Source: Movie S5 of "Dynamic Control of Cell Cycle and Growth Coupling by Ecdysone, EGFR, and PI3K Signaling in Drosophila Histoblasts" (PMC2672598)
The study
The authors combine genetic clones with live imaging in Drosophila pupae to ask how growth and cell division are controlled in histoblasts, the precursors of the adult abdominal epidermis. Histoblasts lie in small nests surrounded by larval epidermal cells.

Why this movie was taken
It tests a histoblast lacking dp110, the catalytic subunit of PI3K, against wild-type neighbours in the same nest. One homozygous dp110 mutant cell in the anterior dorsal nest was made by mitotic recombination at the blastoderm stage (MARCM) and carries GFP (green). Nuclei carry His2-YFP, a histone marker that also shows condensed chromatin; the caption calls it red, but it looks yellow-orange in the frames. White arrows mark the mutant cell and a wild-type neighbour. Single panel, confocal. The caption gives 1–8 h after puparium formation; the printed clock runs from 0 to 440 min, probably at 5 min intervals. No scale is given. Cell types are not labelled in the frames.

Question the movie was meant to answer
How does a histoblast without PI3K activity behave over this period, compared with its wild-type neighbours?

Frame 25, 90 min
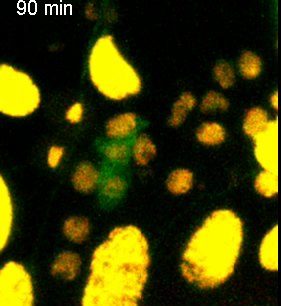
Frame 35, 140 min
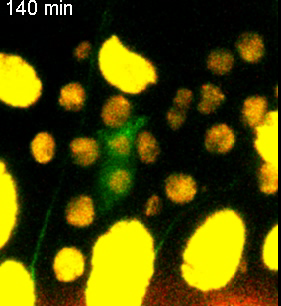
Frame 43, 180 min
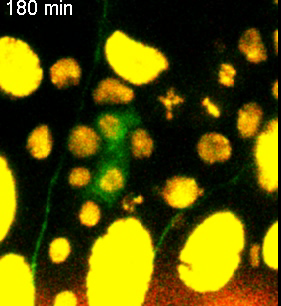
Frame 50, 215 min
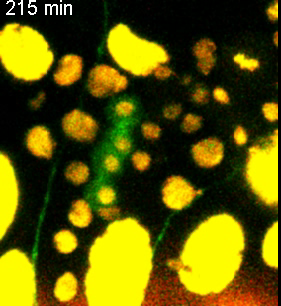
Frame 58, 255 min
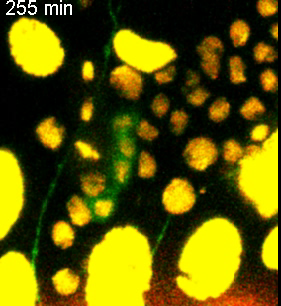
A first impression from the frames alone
Two wild-type sisters leave the division programme together while their nuclei grow. Frames: one cell is at metaphase at 60 min and splits by about 65 min. Its daughters stay trackable and neither condenses again by 440 min, while cells around them divide once or twice. Both nuclei enlarge strongly, mostly before 180 min, and end much larger than any neighbouring histoblast nucleus but smaller than larval ones. Established knowledge: early histoblasts are expected to cleave rapidly with little growth. Inference: because both sisters behave alike, the state was probably set in or before the mother. They could be held in G2, endocycling, committed to another fate, or arrested after faulty mitosis. Part of the size difference simply reflects time without division.

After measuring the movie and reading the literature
Two sister cells regrow instead of dividing again
In one fly nest, where all ten wild-type daughter cells we could follow as a comparison divided again, two sister cells did not divide for over six hours while their nuclei swelled back to about their mother's size, possibly because they were waiting just before division.

The tests that would settle the cause (DNA content, a G2 marker, imaging past 440 min) cannot be run here, and this is one pair in one animal. What is seen is solid. A wild-type cell beside the larval nuclei divides at 65 min, and neither of its two daughters divides again in the remaining 370 min or so. They were followed in every frame: A in 74 of 74, B in 71 of 74, and by eye throughout. By comparison, 10 of 10 other wild-type daughters that I could follow did divide again: 8 of 8 on the left flank and 2 of 2 from the arrowed neighbour. The pair is therefore outside the range seen; the slowest comparison cell took about 310 min.

Their nuclei grow from about 300 px to 1000 px or more. The first reader took this as growth beyond any neighbour. Measured against the start of the movie it is a return: the mother was already 1100-1200 px, and another histoblast reached 993 px half an hour before dividing. Size alone does not mark a new fate.

My preferred reading, at about 55%, is a long wait in a G2-like state. The mother's condensed chromatin was close to that of other plates. B's histone signal rises to about 200, then stays near the mother's 220 before mitosis for over three hours. That fits one round of replication. But it covers one of two sisters. A dims and looks mottled at frames 74-80 and then rises to 210-268, with no clean plateau. Clipping and a gain change at frame 23 also limit these numbers.

One detail was missed. A small body with histone signal lies off the metaphase plate, then beside B, and a speck stays by B later. It resembles a micronucleus, although its track is broken around frames 28-34. A faulty mitosis could delay cells, yet A has no speck, and the mother was late beforehand.

No similar pair turned up in S1, S4 or S7, but these were sampled by eye and are shorter than the hold.

Figure 6B shows the pair unmarked, and the passages read describe these divisions as metasynchronous and growthless. The nearest paper, PMC8967408, finds about half of histoblasts in G2/M at 12 h, during a pause after the cleavages. What is left as new is a hold in two tracked sisters after one observed division. Cause, phase and frequency are open.

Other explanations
1. Delay after faulty mitosis (about 20%). For: off-plate chromatin and a micronucleus-like speck in 1 of 1 mother and 1 of 2 daughters. Against: A has no speck but also stops; the mother was large and late before that mitosis; early gaps in the speck's track. Not testable here.
2. Endocycling or polyploidy (about 12%). For: A's late rise. Against: B flat near the mother's level for about 200 min; plate signal unexceptional.
3. Another fate, e.g. sensory or spiracular (about 10%). For: edge position and large late mother. Against: no counterpart in 3 movies; no markers.
4. Track swap, focus or display artefact (about 3%). For: A's dip at frames 74-80, and fast movement late. Against: every-frame tracking, small steps, both nuclei large throughout.

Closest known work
PMC8967408 (opened, passages) is nearest: histoblasts pause at about 10-14 h after three cleavages, with about half in G2/M by FUCCI at 12 h; cells could not be tracked continuously from about 4 to 16 h. Same: a hold among histoblasts, perhaps in G2. New here: single-cell tracks of two sisters that stop after one observed division, much earlier, and regrow. The G2 part is not shown here.
PMC2672598 (source, opened): G2 arrest with growth in larvae, then growthless cleavage; no such return to growth reported in the passages read.
PMC4538364 (opened, passages): asynchronous early divisions and unequal cell sizes in miR-965 mutants or with excess String; controls synchronous. No matching wild-type pair in those passages.
PMC6389326 (opened, passages): stress-induced, reversible G2 stalling with larger cells in wing discs; damage-driven, other tissue.
PMC5953539 (abstract only): G2-paused tracheal progenitors grow; other tissue.

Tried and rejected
Tetraploid mother: not favoured, as plate signal overlaps other plates. Micronucleus as a sufficient cause: not accepted, since A lacks one. Automatic speck detection found it in only part of the frames where it is visible, so its misses are not evidence of absence. First track lost B at frames 86-92 and A at 94; an every-frame track recovered most of these, but values from frame 90 on are unreliable because B merges with background and the tissue moves fast. S7 candidate dropped. My earlier statement that slow cells form a smooth range up to the pair is narrowed: only 1 of 8 flank daughters was that slow, and it did divide.

